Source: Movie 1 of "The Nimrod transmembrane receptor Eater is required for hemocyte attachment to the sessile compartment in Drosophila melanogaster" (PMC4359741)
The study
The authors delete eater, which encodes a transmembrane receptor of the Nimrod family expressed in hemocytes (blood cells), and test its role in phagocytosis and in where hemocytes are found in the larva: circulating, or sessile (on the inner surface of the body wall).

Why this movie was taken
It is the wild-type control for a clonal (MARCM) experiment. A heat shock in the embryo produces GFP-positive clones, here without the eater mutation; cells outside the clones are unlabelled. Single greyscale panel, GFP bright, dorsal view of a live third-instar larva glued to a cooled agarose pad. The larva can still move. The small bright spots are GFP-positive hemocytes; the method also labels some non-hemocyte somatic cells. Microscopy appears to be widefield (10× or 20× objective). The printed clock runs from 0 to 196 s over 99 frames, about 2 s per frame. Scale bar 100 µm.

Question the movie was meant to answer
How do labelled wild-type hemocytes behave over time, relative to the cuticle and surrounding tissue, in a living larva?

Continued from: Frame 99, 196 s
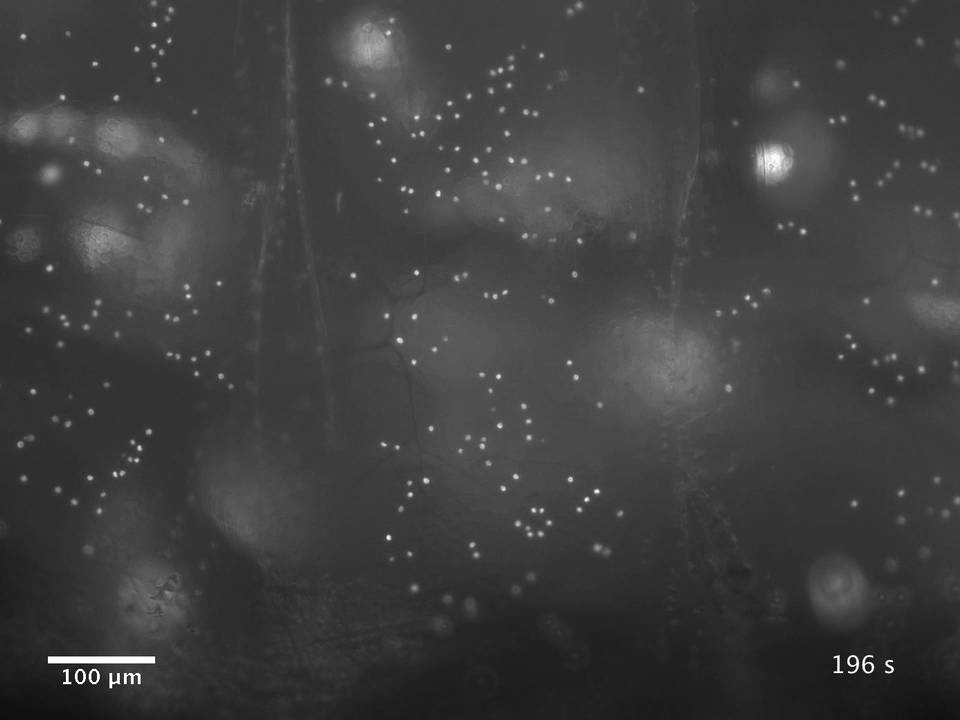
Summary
Most labelled wild-type hemocytes form a segmentally patterned sessile population on the body wall, while contractions shift the viscera beneath them. Three patches are present at 0 s and still recognizable at 196 s. Major movements occur near 26-36, 60-66, 102-110 and 164-182 s, each with the viscera sliding tens of micrometres one way and then recoiling. Wall hemocytes shift less, often the opposite way, and largely keep their pairs and rows. In quiet stretches of 10-40 s, about 95-99% of the steadily visible labelled spots stay in place.

Muscle contraction probably shortens and tilts the wall while pressure displaces organs, including large GFP-positive bodies that are probably fat body. Between contractions, deeper tissue also pulses sideways by about 20 µm for under 4 s (42, 48, 138, 144 and 150 s), perhaps driven by heart or gut, without carrying most of the hemocytes over it. Streaks that are probably circulating cells appear with the 42 and 48 s pulses and around 58-70, 100-106 and 158-170 s. A few cells are clearly not fixed: one wanders near the central tracheal fork, and one in the right patch leaves its partner at 88 s and moves off again at 100 s; a cell, probably the same one, is back beside the same neighbours by 106 s.

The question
Largely answered for the sessile majority: wild-type hemocytes stay with the body wall and hold formation as underlying tissue slides. The central ring, only roughly 30 µm displaced between 0 and 196 s, is the simplest evidence. Stronger tests are 64-66, 108-110 and 164-166 s, when bodies slip from beneath stationary hemocytes, and 138-150 s, when the shear is sideways. Shared drift alone proves little.

The hold is not absolute. The right-patch cell looks like a detachment and re-attachment, though identity across 2 s gaps is inferred. The movie does not measure the size of the circulating pool or a rate of exchange, and unlabelled cells are invisible. Without mutant clones, it cannot establish whether Eater is responsible. The companion movie of eater-mutant clones looks very different: many labelled cells stream and lose formation. Over 10 s, a single shared shift matches about a quarter of spots there, against more than three quarters here. In other work, eater mutant larvae lack sessile hemocytes altogether (PMC6852320).

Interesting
First, a few hemocytes move in bursts and then rest. The right-patch cell moves about 27 µm at 88 s and about 60 µm between 98 and 102 s. A round cell beside its old neighbours from 106 s keeps station with them to at least 138 s. I am fairly sure of the movements, less sure that it is one cell throughout. Photoconverting single sessile cells and imaging at 50 frames per second or faster would test release and recapture.

Second, deep tissue pulses recur 6 s apart, and streaks coincide with two of them. Heart or gut pumping could move both tissue and blood cells. Confidence is moderate for the pulses and low for the driver, since 2 s sampling can disguise a faster rhythm. Fast imaging with heart and gut markers would separate the two.

Third, hemocytes near the right segment boundary undergo greater, partly reversible strain, and three more appear there between 188 and 192 s. Folding could locally stress or conceal sessile cells. I am fairly confident of the strain, less so of the folding. Labelling cuticle and muscle alongside hemocytes would show whether cells hide in creases or truly move.

